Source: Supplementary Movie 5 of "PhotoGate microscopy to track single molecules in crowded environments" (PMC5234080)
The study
The authors develop a light microscopy method that uses a focused laser beam to control how many fluorescent molecules are present in a chosen region of a living cell, and apply it to proteins in cultured mammalian cells, including the receptor EGFR at the cell surface.

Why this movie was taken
It is a conventional bulk photobleaching measurement on EGFR. A COS7 (monkey fibroblast) cell expresses EGFR fused to a green fluorescent protein (eGFP according to the movie caption; the main text names mNeonGreen for this type of assay). Grey level reports the tagged EGFR; brighter means more unbleached fluorophore. Single panel. A circular region 4 µm in diameter on the membrane is bleached with one exposure of a collimated laser beam; bleaching frames are marked by red borders. The text describes the measurement as made in serum-starved conditions. The window is 12.7 x 12.7 µm (120 x 120 pixels, about 0.106 µm per pixel). Acquisition is 10 frames per second; 300 frames, about 30 s.

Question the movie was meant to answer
How does the EGFR fluorescence in and around the bleached region behave over time, and what does this say about the mobility of the receptor?

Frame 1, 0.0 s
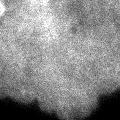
EGFR is a receptor tyrosine kinase that crosses the plasma membrane once, with a ligand-binding domain outside the cell and a kinase domain in the cytoplasm. EGF binding promotes dimerization and activation; in serum-starved cells little ligand should be present, so most receptors are expected to be inactive and diffusing laterally as monomers or small pre-formed complexes. Corrals of cortical actin, clathrin-coated structures and endocytosis can slow or trap some of them.

Here the COS7 cell is still unbleached. Tagged EGFR fills the membrane almost continuously out to the irregular cell margin, too dense to resolve single receptors, and no large clusters stand out in the central region shown in the close-up. The broad brighter zone farther into the cell, and the very bright body beyond it, probably reflect overlapping or folded membrane or receptor-loaded internal compartments; dimmer patches may be membrane lying farther from the coverslip. One frame cannot separate these.

The bleach will destroy fluorophores within a 4 µm circle while presumably leaving the receptors in place. Any recovery then depends on unbleached receptors exchanging in from the surrounding membrane. At 0.1–0.3 µm²/s, typical of reports for EGFR, that should take several seconds to about ten; trapped receptors would leave a lasting deficit.

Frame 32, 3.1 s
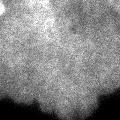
The cell is still in its pre-bleach steady state: no bleached circle has appeared, and EGFR coverage and the broad bright and dim zones hold their places over about 3 s. The margin moves by less than 0.1 µm, though one lobe is already creeping outward at about 0.02 µm/s. Most fine grain changing from frame to frame is detection noise, not receptor movement. A faint brightening at the far inner edge of the field late on is too slight to interpret.

Stable fluorescence does not mean still receptors. At the diffusion rates assumed earlier, a free receptor would wander roughly 1–2 µm in this time, but one labelled receptor replacing another leaves the average unchanged. A chance excess of mobile receptors in flat membrane should have begun to flatten. Instead the brighter zone persists, and so does a faint sub-micrometre mottling that emerges when frames are averaged. Both therefore favour overlapping membrane, internal compartments or uneven distance from the coverslip, though trapped receptors or fixed unevenness in the light could also maintain them. The membrane dims by about 4%, probably from imaging bleaching, so the baseline is usable but needs correction; only the bleach will expose exchange.

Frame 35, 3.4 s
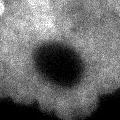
The laser has now destroyed nearly all the EGFR fluorescence in one patch of membrane during a flash lasting two frames (0.2 s): its centre keeps only about 2% of its earlier signal, almost as dark as the cell-free background. The receptors themselves are presumably still there, invisible to the camera. Membrane more than 5 µm away loses only about 2%, and the bright inner zone and the cell margin are essentially unchanged, so the loss is local photochemistry, not receptor internalization or membrane retraction. Because the light is collimated, any tagged receptor in vesicles beneath the patch was probably bleached too.

The patch is oval, about 4.6 by 5.8 µm at half depth, so larger than the nominal 4 µm circle, with a soft rim. Beam fall-off would blur the rim, and receptors crossing it during a few tenths of a second (roughly 0.5 µm at the rates assumed earlier) would add to this; one frame cannot separate them. The real size matters, because refilling time grows with the square of the radius: receptors must reach a centre about 2.6 µm from the rim. The side toward the cell interior is a little less dark, probably from uneven bleaching. Refilling is not yet demonstrated. If EGFR is mobile, the rim should brighten first, whereas reversible fluorophore dark states would recover throughout the patch.

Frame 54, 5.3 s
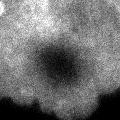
Unbleached EGFR is now diffusing into the patch while bleached receptors diffuse out, so the receptor is laterally mobile here. The signal returns from the rim inward: the core darker than a fifth of its surroundings shrinks from about 4 to 2.5 µm across, while the half-depth contour hardly moves and the rim gradient almost doubles in width, from about 1.1 to 2 µm. The membrane just outside the original rim also dims slightly, as expected if dark receptors are leaving.

This pattern answers the earlier question: fluorophores recovering from dark states would brighten the whole patch at once and would not blur the edge outward. Delivery of new receptors by vesicles should likewise appear as scattered spots, and no strong ones are visible in the patch. The cell margin shifts by only about 0.1 µm, so membrane flow or retraction is not needed to explain the change.

At about 0.2 µm²/s, within the range assumed earlier, diffusion from the patch's actual shape predicts about 9% at the centre 1.9 s after the bleach, and it is now near 10%. The centre lags because few receptors have yet travelled the full 2.6 µm from the rim; it is too early to infer a trapped fraction.

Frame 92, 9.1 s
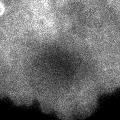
Unbleached EGFR has now reached the middle of the patch in appreciable numbers. The core rises steadily from near-black to about a third of the distant membrane's level, both relative to their pre-bleach brightness. The deficit becomes shallower and wider with no distinct edge left, as expected when bleached receptors spread into the neighbouring membrane while bright ones replace them.

The timing fits diffusion: starting from the patch's real size and soft rim, about 0.2 µm²/s takes the centre from about 9% at 1.9 s after the bleach to about 30% at 5.7 s, and it reaches 32%. One mobile population therefore explains both the initial lag and the later filling. No strong spots of delivered receptor or persistently dark clusters stand out in the patch.

The cell is not quite still. One lobe of the margin, to one side of the patch, creeps outward by about 0.15 µm, probably slow protrusion; this is too little and too far away to refill the patch. The darkest remnant lies slightly off-centre, perhaps from uneven bleaching or locally slower exchange. The bright inner zone persists, still favouring overlapping membrane or internal compartments. Because recovery continues, the remaining deficit cannot yet be called a trapped fraction.

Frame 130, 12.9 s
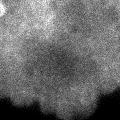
EGFR exchange between the bleached patch and its surroundings continues, but more slowly as the gradient driving it flattens. The centre rises from about a third to just under half of the distant membrane's level, and the deficit is now a shallow, broad depression. For the real patch, simple diffusion at 0.2 µm²/s predicts about 45% at the centre 9.5 s after the bleach, and about 48% is present. Slowing is therefore expected even if every receptor is mobile, and does not itself indicate trapping.

The bright inner zone and the membrane around the patch are dimmer by several per cent. Outgoing bleached receptors probably contribute, along with imaging bleaching, because distant membrane fades too. Where the bright zone borders the patch it fades as much as ordinary membrane at the same distance. Much of its signal is therefore probably in connected surface membrane, which weakens the case for sealed internal compartments. The off-centre dark remnant is fading too, so it is not a fixed, trapped cluster. The lobe of the margin keeps creeping outward, by about 0.1 µm, while the margin on the other side of the cell tip begins to draw back.

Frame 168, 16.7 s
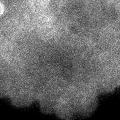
EGFR exchange is still erasing the bleach, but the changes are now small because little gradient remains. The centre rises from just under half to about 54% of the distant membrane's level, and the deficit blends so gradually into its surroundings that its border toward the bright inner zone is hard to place. Diffusion at 0.2 µm²/s from the real patch predicts about 54–55% at the centre 13.3 s after the bleach, so a mostly mobile receptor population still fits.

Diffusing receptors have now spread about 3 µm, comparable to the distance from the patch's rim to the cell margin. If the margin were a dead end, the membrane there should refill less than the interior side. It does not clearly do so: compared with their pre-bleach levels, all sides are dimmed to a similar extent at the same distance from the patch. The upper membrane continues around the edge and probably supplies receptors too, though the beam may have bleached part of it. A faint dark remnant persists near the centre, where simple diffusion would leave it last; a small trapped fraction is neither shown nor excluded.

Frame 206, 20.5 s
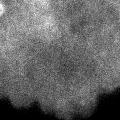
EGFR exchange is slowing but still measurable: the centre rises from about 54% to 64% of the distant membrane's level over 3.8 s, and the dark middle merges further into a broad dim area. Diffusion at 0.2 µm²/s from the real patch predicts about 62% by now, so the slower pace does not reveal a trapped fraction.

The centre is still some 15–25% darker than the naturally dim membrane farther into the cell, so the bleach has not yet sunk into the cell's own unevenness. Part of the remaining dimness is shared: membrane far from the patch has itself fallen to about 83% of its starting level, probably from imaging bleaching and some mixing with dark receptors. Only comparison with each spot's pre-bleach level, corrected for that fading, can measure an immobile fraction.

The margin keeps remodelling slowly. The advancing lobe has gained about half a micrometre since the start, while the margin on the other side of the cell tip has drawn back or lifted by about 0.4 µm. No new clusters appear in the patch.

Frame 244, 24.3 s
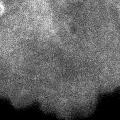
EGFR exchange continues in its slow tail: the broad deficit becomes a little shallower, the centre rising from about 64% to 70% of the distant membrane's level, which is hard to see in any single moment. Diffusion at 0.2 µm²/s predicts about 67%, so the tail is no slower than a fully mobile population allows, though a small trapped fraction is not excluded.

The more informative point is what has not blurred. Diffusion has largely erased a bleach about 5 µm across, yet the bright inner zone, less than 4 µm wide, keeps a fairly abrupt border. A dim spot in the unbleached inner membrane, about 0.7 µm across and some 25% dimmer than its surroundings, has also held its place and contrast, although mobile receptors should fill a gap that size well within a second. Inside the patch, the faint mottling seen before the bleach has returned in the same pattern. Receptors trapped in those bright specks would have stayed dark, so the specks must be refilled by exchange. All three are therefore probably structural, such as overlapping membrane, differing distance from the coverslip or local barriers, or partly fixed unevenness in the light, rather than uneven concentrations of freely diffusing receptors.

The advancing lobe has nearly stopped, and its small movement cannot explain the recovery.

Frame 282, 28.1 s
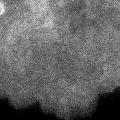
EGFR is now so well mixed across the bleached membrane that further exchange is barely detectable: the centre goes from about 70% to 73% of the distant membrane's level over these 3.8 s. Diffusion at 0.2 µm²/s from the real patch predicts about 71%. The centre is now close in brightness to the dimmest inner membrane, so what remains blends into the cell's own unevenness. The margin moves little, apart from slow drawing back on one side, and no new clusters appear.

The small dim spot in the inner membrane blurs into noise in some frames but keeps its place and contrast when frames are averaged, so it still points to a fixed structure. The bright inner zone also persists, although its lead over the dim inner membrane has shrunk by roughly a tenth. Mixing with dark receptors from the nearby patch may explain part of that loss, as expected if it is connected surface membrane.

Overall, refilling from the rim inward over seconds shows that most of the tagged EGFR moves laterally. Diffusion at 0.2 µm²/s, started from the measured patch, reproduces the centre's recovery throughout, without needing an immobile fraction. A small one remains possible. Averaged recovery also cannot separate monomers from dimers or briefly confined receptors; that requires tracking single molecules.

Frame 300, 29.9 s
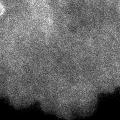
EGFR shows no clear new change over this last 1.8 s: the broad central dimness, the bright inner zone and the cell margin all persist, and differences between moments are no larger than the noise. That is expected for a nearly mixed receptor population. Diffusion at 0.2 µm²/s from the real patch raises the centre by only about one percentage point, to roughly 72% of the distant membrane, and it stands near 74%.

Even with every receptor mobile, this model leaves a central deficit of more than a quarter at the end, so the remaining dimness is not evidence of trapping. A slightly faster rate combined with a trapped fraction of about a tenth fits almost as well. A longer recording, corrected for imaging bleaching and compared with pre-bleach levels, would be needed to separate the two.

The small dim spot in the inner membrane is still in the same place. Freely moving receptors would fill such a gap in well under a second, so it is probably structural, perhaps membrane lifted from the coverslip or a region that excludes receptors.

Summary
EGFR spans the plasma membrane and moves within it by thermal diffusion, restrained wherever cortical actin, coated structures or other proteins hold it. Until 3.1 s this COS7 cell kept a nearly steady average of tagged receptor, fading by about 4%. A flash at 3.2-3.3 s then destroyed nearly all the fluorescence in an oval patch of about 4.6 by 5.8 µm, presumably leaving the receptors in place. By 5.3 s bright EGFR was entering from the rim while dark receptors left, shrinking the darkest core from about 4 to 2.5 µm and softening the edge. The centre lagged, at about 10% of distant membrane at 5.3 s, then reached 32% at 9.1 s, 48% at 12.9 s, 64% at 20.5 s and 74% at the end, slowing as the gradient flattened. No strong delivery spots appeared in the patch, so lateral exchange best explains the refilling. Meanwhile one lobe of the margin advanced about 0.6 µm and the other side drew back about 0.4 µm, too little to explain recovery.

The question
The movie answers most of it. It shows that most of the tagged EGFR is mobile: the patch is nearly black at 3.4 s, refills inward with a spreading edge and nearly blends in by 24.3-29.9 s. Diffusion started from the measured patch fits best at about 0.2 µm²/s with all or nearly all receptors mobile; about 0.26 µm²/s with a tenth trapped fits almost as well. The remaining central deficit of about a quarter is what full mobility predicts for a patch this large. Distant membrane dims to about 80%, probably from imaging bleaching plus some mixing. The study's companion recording of a 17 µm bleach in another cell also refills inward, its centre reaching about 40% of its surroundings after some 200 s, a rate about half as fast by a crude disc estimate. In CHO cells, bleach recovery gave 0.067 µm²/s with 14% immobile before EGF (PMC6650801), so the value depends on cell and method. Averaged recovery cannot distinguish monomers, dimers or briefly trapped receptors.

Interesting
1. Fine structure survives receptor exchange. A dim spot about 0.7 µm across stays in place from 0.0 to 29.9 s, although mobile receptors should fill it within a second, and faint mottling inside the patch is wiped out at 3.4 s and returns in the same pattern, clear by 9-12 s. Trapped receptors would have stayed dark, so membrane height, folds or receptor-excluding regions are likelier; uneven illumination could add to the mottling. I am sure of the persistence, unsure of the cause. A membrane dye with EGFR, plus TIRF at several angles, would separate these.

2. A lobe of the margin advances about 0.6 µm between 0.0 and 24 s, then nearly stops, while the margin on the other side of the cell tip draws back or lifts by about 0.4 µm. The lobe was already advancing at about 0.02 µm/s before the flash, so the laser need not have started it; slow protrusion despite starvation is probable. I am fairly confident of the movement, not its cause. Edge tracking with an actin marker, Arp2/3 inhibition and unbleached control cells would test it.

3. The bright inner zone keeps its place and outline, yet where it borders the patch it fades from about 91% of its starting level at 3.4 s to 71% at the end, as ordinary membrane does at the same distance. It is therefore probably surface membrane that exchanges receptors with its surroundings, perhaps folded or closer to the coverslip, rather than sealed compartments. Moderate confidence, because the brightest parts were near the display limit. Bleaching inside the zone, with a membrane dye and an endosome marker, would tell.

